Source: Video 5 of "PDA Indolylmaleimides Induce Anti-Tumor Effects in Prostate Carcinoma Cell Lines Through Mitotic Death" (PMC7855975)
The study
The authors test two synthetic indolylmaleimide compounds, PDA-66 and PDA-377, on two human prostate carcinoma cell lines (PC-3 and LNCaP) and one canine line (CT1258), and compare the responses of the lines.

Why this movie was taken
It is one of a set of live imaging movies of each line with either compound or with solvent (DMSO) only. The file carries no label of cell line or dose. From the file order and the look of the cells it is most probably human LNCaP cells with 5 µM PDA-66, but this is not certain. Cells were seeded in 96-well plates, grown for about 24 h before the compound was added, and then filmed at 37°C and 5% CO2. Single panel, greyscale transmitted-light view with no fluorescent marker. The printed clock runs from 0 to 3 days (72 h); 145 frames, so about 30 min per frame (the paper states one image every 15 min). Scale bar 250 µm.

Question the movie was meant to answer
How do the shape, behaviour and number of the cells in the field change, if at all, over 72 h with the compound present?

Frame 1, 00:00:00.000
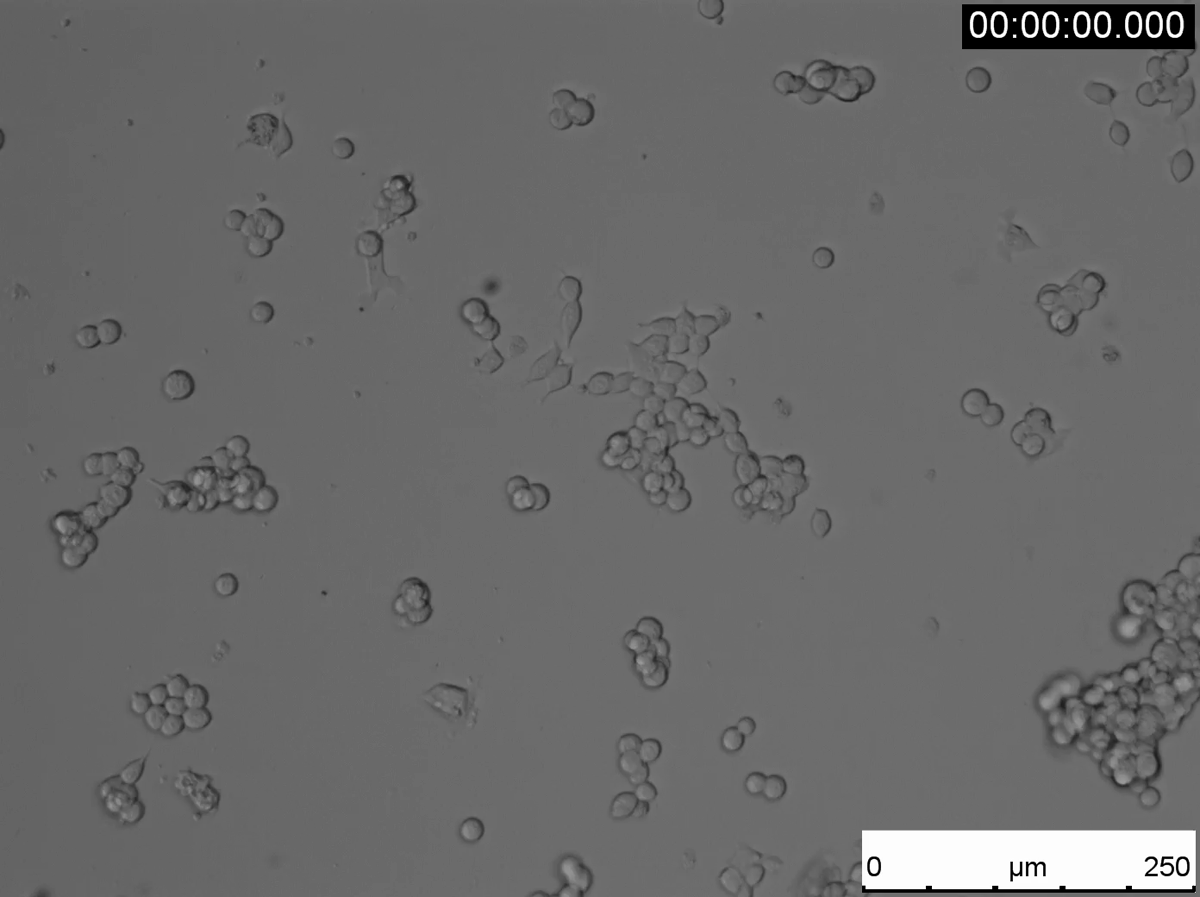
These are most probably LNCaP cells, a human prostate carcinoma line derived from a lymph node metastasis. In culture, LNCaP cells grip the substrate weakly, hold to one another through cadherin junctions, tend to grow in clumps, and divide slowly, roughly every one and a half to two and a half days. An attached cell spreads by pushing out actin-driven protrusions and keeps its elongated form with microtubules. To divide, it rounds up and rebuilds those microtubules into a spindle. Indolylmaleimides were developed as kinase inhibitors, notably of GSK-3β, and PDA-66 has been reported in other cells to disturb microtubules, so spreading, division and survival are all things the 72 h could test.

At the start, the population is sparse and poorly spread. Most cells are smooth spheres about 15–20 µm across, single, paired or in small clusters, with one multilayered aggregate. Spindle-shaped, attached cells are a minority, mainly in and beside the central colony. The smooth outlines suggest most cells are intact; a few ragged, granular bodies are probably dying or dead. So many round cells cannot all be mitotic; weak attachment after plating is likelier, though an early compound effect cannot be excluded. Touching pairs may be sisters or simply adherent neighbours.

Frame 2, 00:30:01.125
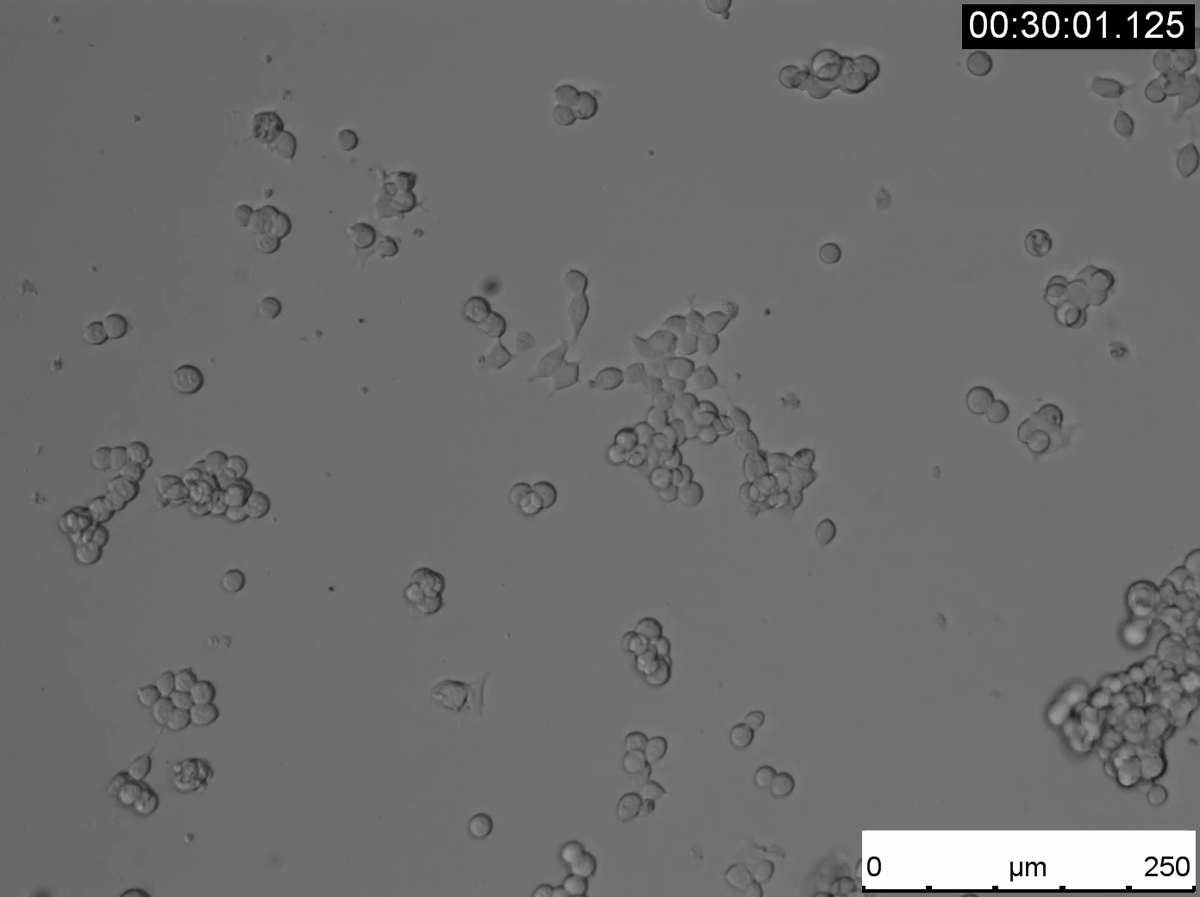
A few of the attached cells are giving up their spread form while most of the population holds still. Near the upper-left clump, the spread cell lying against a round one draws its long trailing process back to a short, forked foot, and a small oval cell now sits beside it. A flat, angular cell above the right-hand cluster seems to have become a granular sphere, and a slender cell beside a granular one has shortened. Rounding this quickly probably means actomyosin contraction and loosened adhesions. Mitotic entry, microtubule disturbance by the compound and ordinary LNCaP shape cycling all fit, and no division is visible yet to settle it.

The loss is not general. At lower left, a teardrop-shaped cell has lengthened a thin process to the edge of the eight-cell cluster, so it can still build protrusions. The ragged body beside it has become a compact, granular ball; it may be alive and contracting, so calling it dying was premature. The other clusters keep their arrangement.

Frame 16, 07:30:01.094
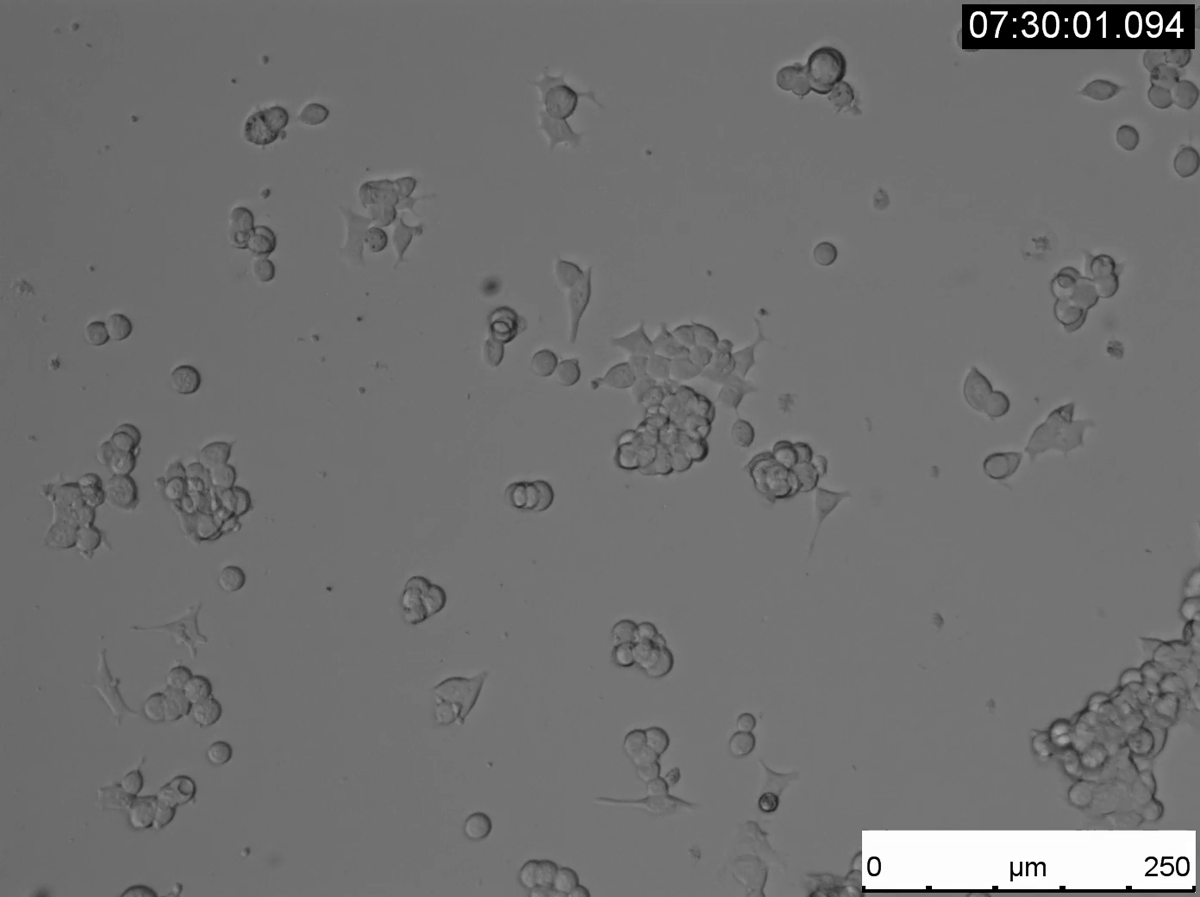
The population is now attaching and spreading on balance, so it can still build adhesions and protrusions. Two members of the eight-cell cluster crawl out and flatten into thin, branched cells. The oval cell below the central colony's right-hand satellite draws out a long tail, and cells under the upper trio become star-shaped. The large aggregate settles, its lower edge loosening into a sheet, probably as substrate grip begins to compete with cell-cell adhesion. This supports late attachment for many of the round cells and makes the first half hour's rounding look local.

Contraction persists alongside: the bridge between the central colony and that satellite parts, leaving two compact masses, and two angular cells beside the colony round up by about 5 h. No clear division accompanies this.

Damage is sporadic. The granular cell above the right-hand cluster swells into a pale ghost by 2:00 and later collapses to debris, suggesting membrane rupture. Near the bottom, a round cell shrinks by 6:30 and is dark from 7:00, touching but distinct from a star-shaped neighbour, possibly in apoptosis. Neither can be pinned on the compound.

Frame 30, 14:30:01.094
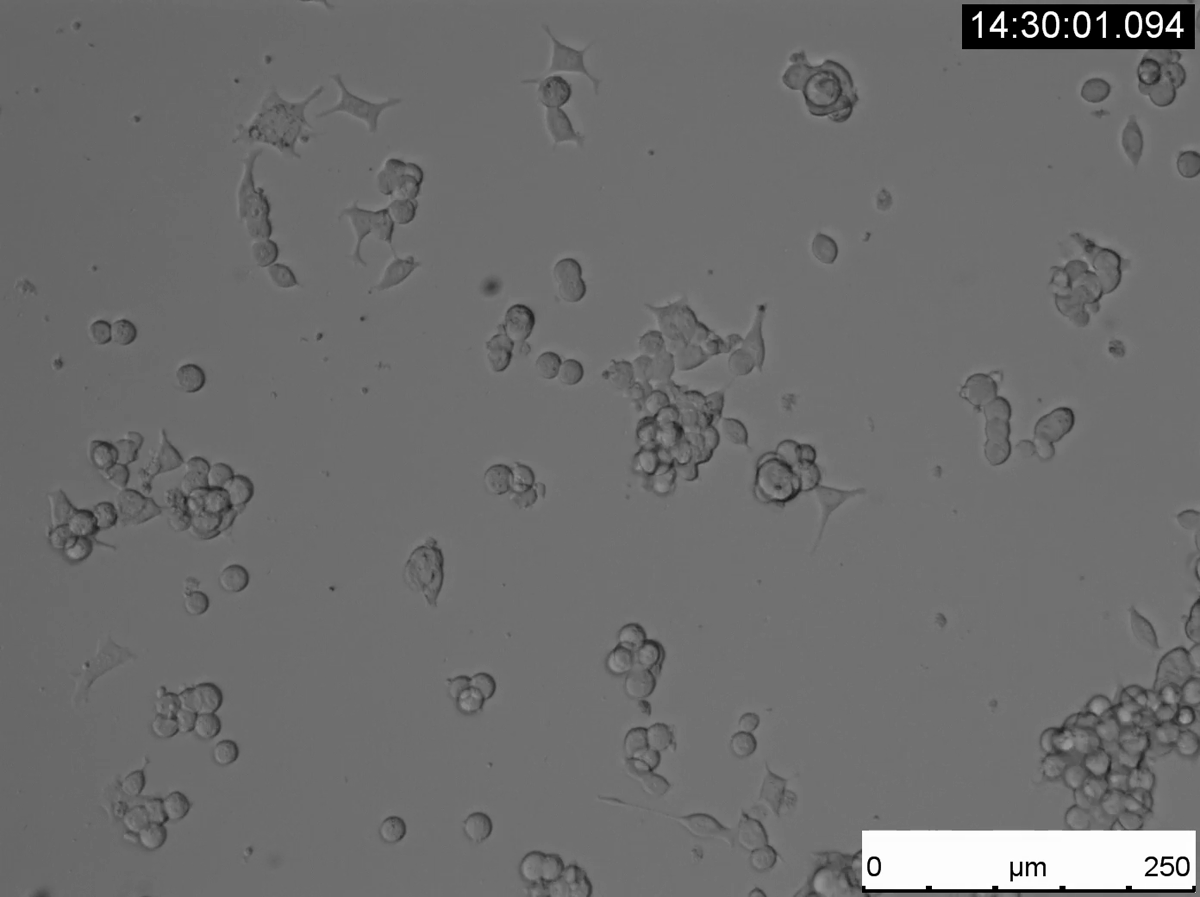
The population is cycling between spreading and contraction, so the net attachment I described earlier has not held. At upper left, cells beside the granular body become star-shaped or line up as a spindle-like chain, and the body itself flattens into a ragged, spiky cell, so its granularity did not mean death. Meanwhile the loosened sheet under the large aggregate rounds into grape-like cells by about 11 h. The central colony's flat margin shrinks, the angular cell at right becomes oval, and a lower-left crawler elongates, then rounds by 13:30.

Repeated retraction suggests unstable adhesions under actomyosin tension. Microtubule disturbance could contribute, but weak LNCaP attachment also fits.

No division is clear. An angular cell carrying a sphere resolves into three touching round bodies by 10 h; two cells were already distinct at 7:30 and the third emerges from a spread form without rounding first, so separating neighbours are likelier than daughters. Another sphere appears without a visible parent, probably drifting in. The dark body near the bottom pales to a granular remnant by 9:00 and stays one against its spread neighbour. Shrinkage, darkening and then loss of contrast make this the first death that fits apoptosis, though no marker confirms it.

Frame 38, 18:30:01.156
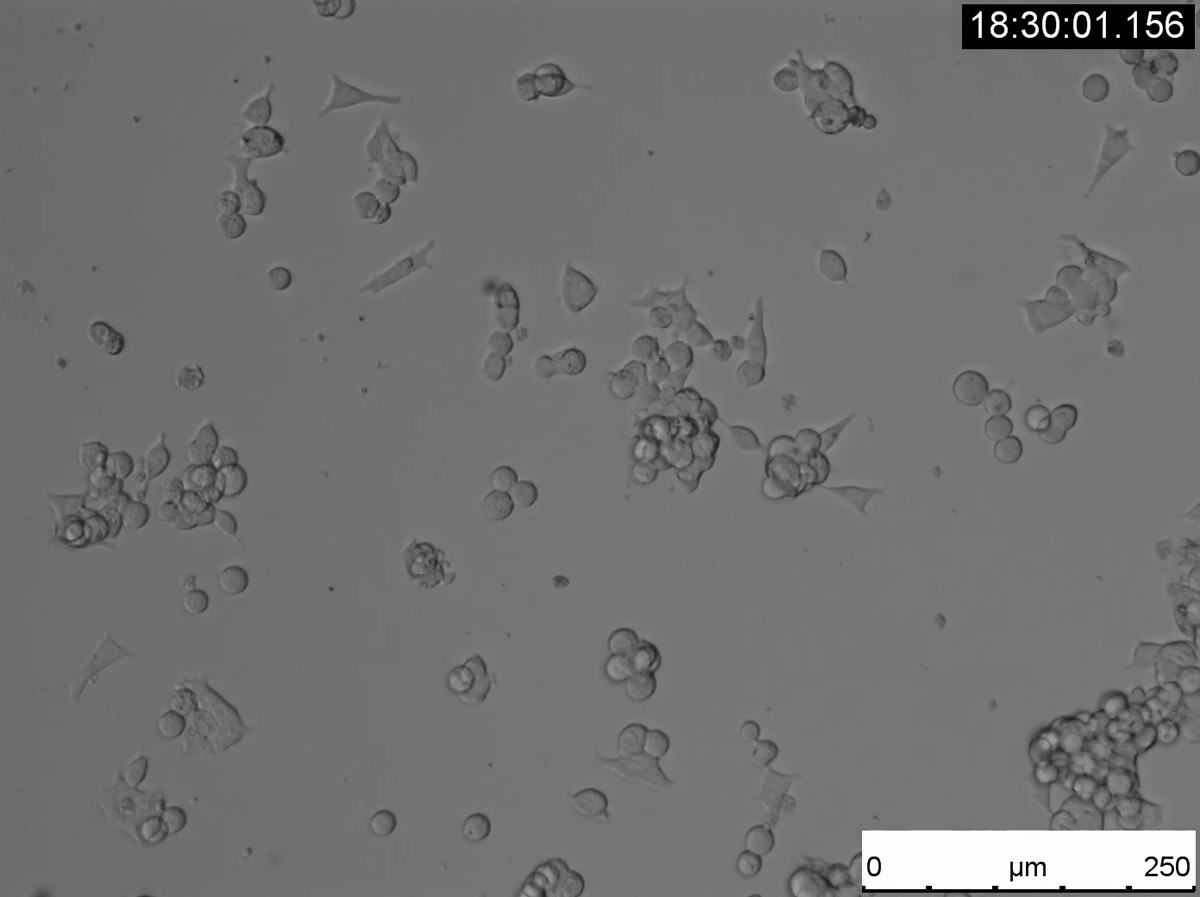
A second cell now dies in a sequence that fits apoptosis, after the one near the bottom. It is a smooth sphere near the left-hand pair at 14:30, is lobed by 15:00, dark and compact through 16:30, then a pale, granular remnant from 17:00. Caspase-driven actomyosin contraction and blebbing, followed by loss of membrane integrity, would produce this order, though no marker confirms it. The ragged, inclusion-filled cell at mid-left breaks into a knobbly mass by 18:00 and may be following. The nearby pair turns dark and irregular at about the same time, but could still recover, as others have.

Spreading and retraction still coexist. The small lower-left clusters flatten into broad sheets, the right-hand cluster extends flat margins and the upper-left spindle cell lengthens, so polarity and adhesion survive in many cells. The star-shaped cell at the top and the long-tailed cell near the bottom round up instead. No division is clear; without a DMSO comparison, these deaths cannot be assigned to the compound.

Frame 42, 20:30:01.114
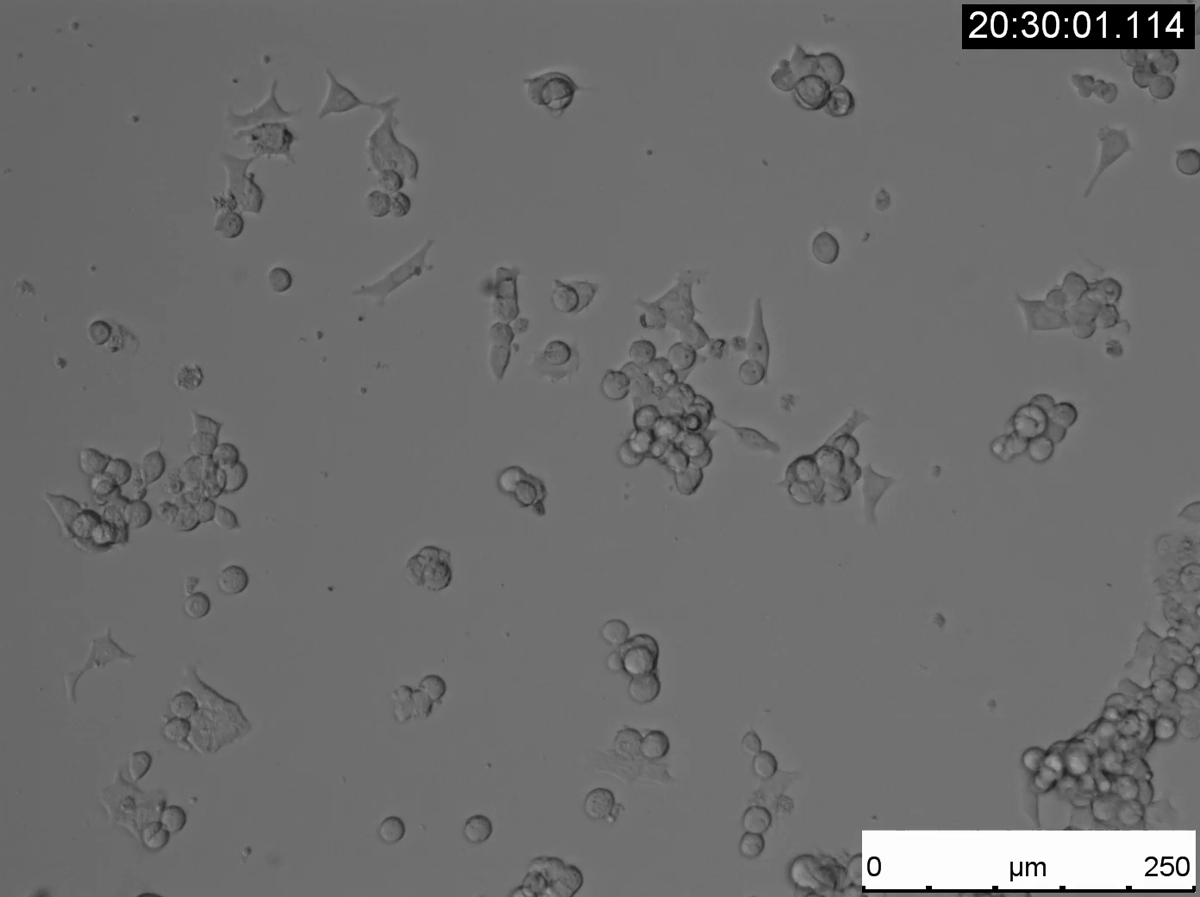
Cell-cell adhesion is now winning locally over spreading, and small groups pull together. On the right, one member of the four-cell chain bulges with vesicle-like lobes at 19:00 and flattens irregularly by 19:30; chain and neighbouring trio then merge into one compact cluster by 20:30. Cadherin contacts and cortical contraction would explain this. The small group near the middle also compacts, and a dark, pointed fragment reaches it by 20:00. The fragment left a cluster further down after 15:00 and crossed roughly 170 µm of open substrate in 5 h, changing course while other debris stayed put. It is therefore probably a small motile cell or cell fragment, not something hauled in by the group, though drift is not excluded.

Migration persists elsewhere: a cell tethered to the central satellite breaks away by 19:30 and becomes star-shaped. The upper-right cluster withdraws its upper flat margin but keeps another at its flank.

Fates diverge among damaged cells. In the dark left-hand pair, one cell is round and smooth while its partner is now a granular remnant, probably dying. A sphere at top right becomes several small lobes by 20:30, which could be early apoptotic blebbing. The knobbly mid-left mass instead smooths and compacts, so my suggestion that it was following into death is weakened. No division is clear.

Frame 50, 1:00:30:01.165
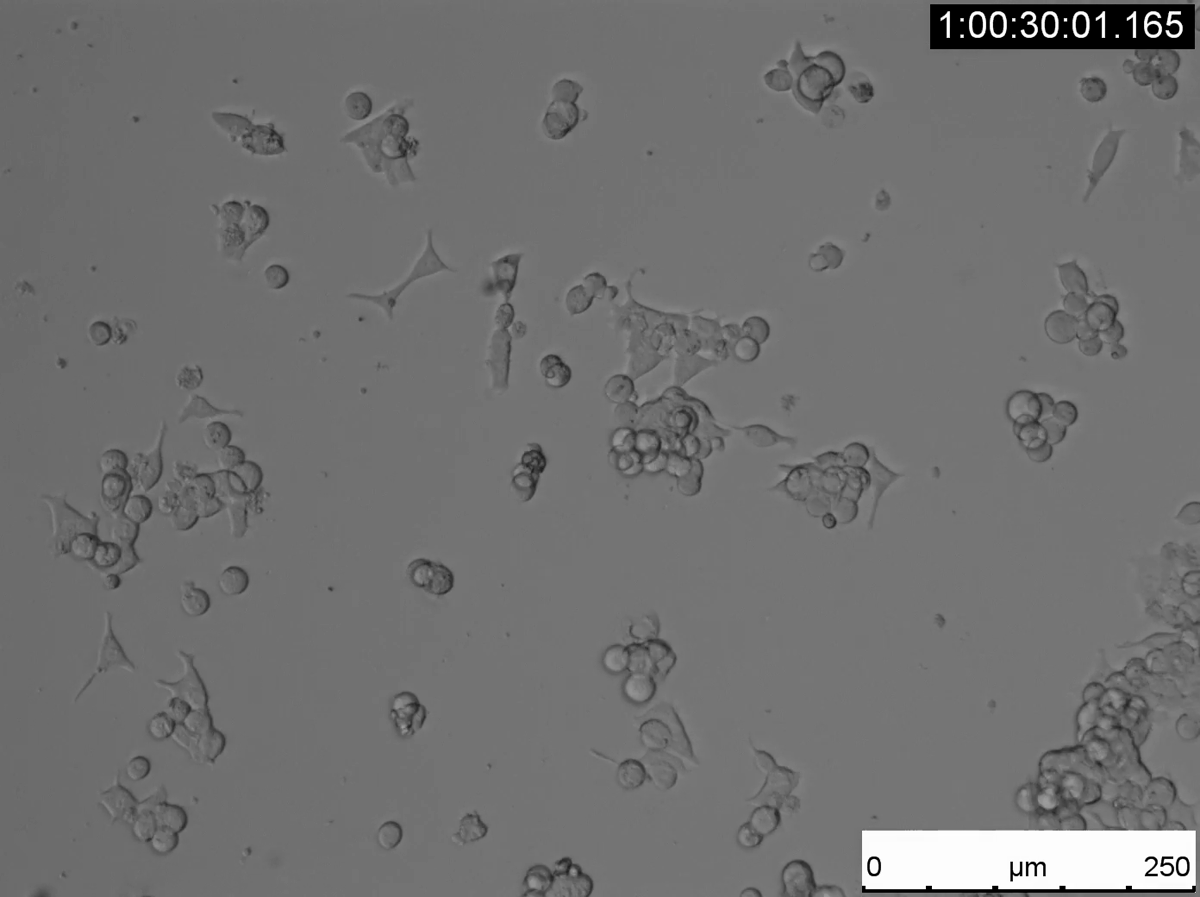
Violent blebbing is becoming more frequent among small, poorly attached groups, and whether it ends in death is not yet settled. Below the spindle-like chain, a rounded group grows many lobes between 22:00 and 23:00, then shrinks into dark, irregular bodies by 24:00. That order fits apoptotic blebbing and condensation, though no marker confirms it. An isolated sphere near the bottom is ragged at 23:30, smoother at 24:00 and ragged again at 24:30, and the upper-right one becomes pale and lobed. The lobed body at top right has condensed into a granular ball, strengthening the suspicion of apoptosis.

Other cells still spread: the upper central colony flattens into a sheet, and the long spindle cell broadens at both ends across a thin middle, so adhesion and polarity persist.

The knobbly mid-left mass is two smooth, touching spheres from about 22:00, so it was probably an adherent pair.

Beside the chain, a similar pair has overlapped. Two smooth spheres touched until 17:00; one then blebbed and spread as a thin skirt beneath its partner by 20:00, contracted with lobes at 21:30, and the two packed into one dark ball by 22:00. Its two lobes at 24:00 are therefore old neighbours coming apart, not daughters.

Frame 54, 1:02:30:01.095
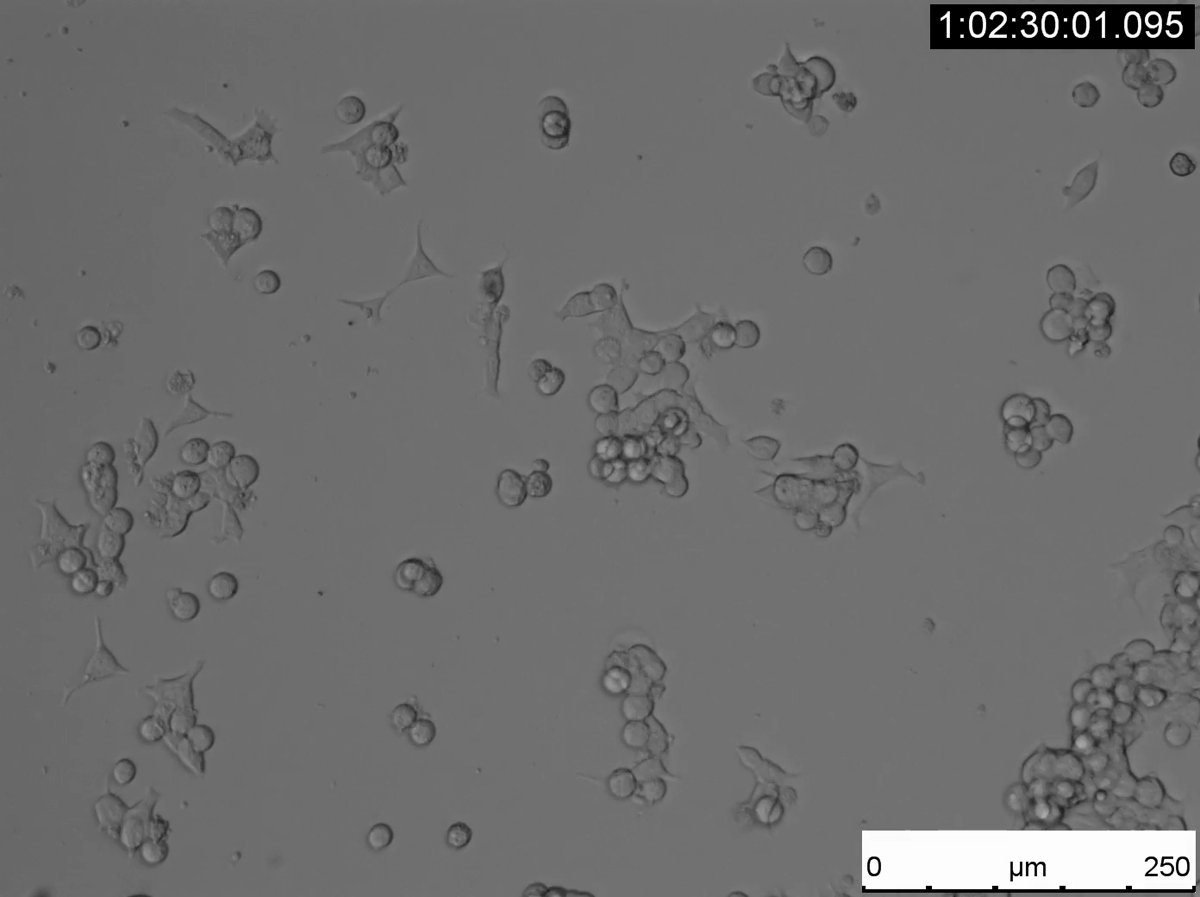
Most of the cells that blebbed and darkened around 24 h are now recovering. Below the spindle-like chain, the dark, lobed group smooths by 25:30, turns ragged again at 26:00, and by 26:30 is an oval cell beside a granular sphere. The lobed pair near the lower middle becomes two smooth spheres. The ragged cell near the bottom turns lens-shaped, then round, and the pale upper-right body also becomes a smooth sphere.

This is reversible blebbing: cortical contraction probably drives membrane off the actin cortex, which then reassembles and pulls it back. In endothelial cells, microtubule loss acts through GEF-H1, Rho and ROCK to provoke such blebbing (PMC7339229); the compound could do this, but weak attachment could too.

Attached cells keep remodelling. The upper-left ragged cell and its partner spread, while triangular cells in the central colony round up, as does the spread cell below the middle group. The overlapped pair beside the chain separates into two unequal neighbours.

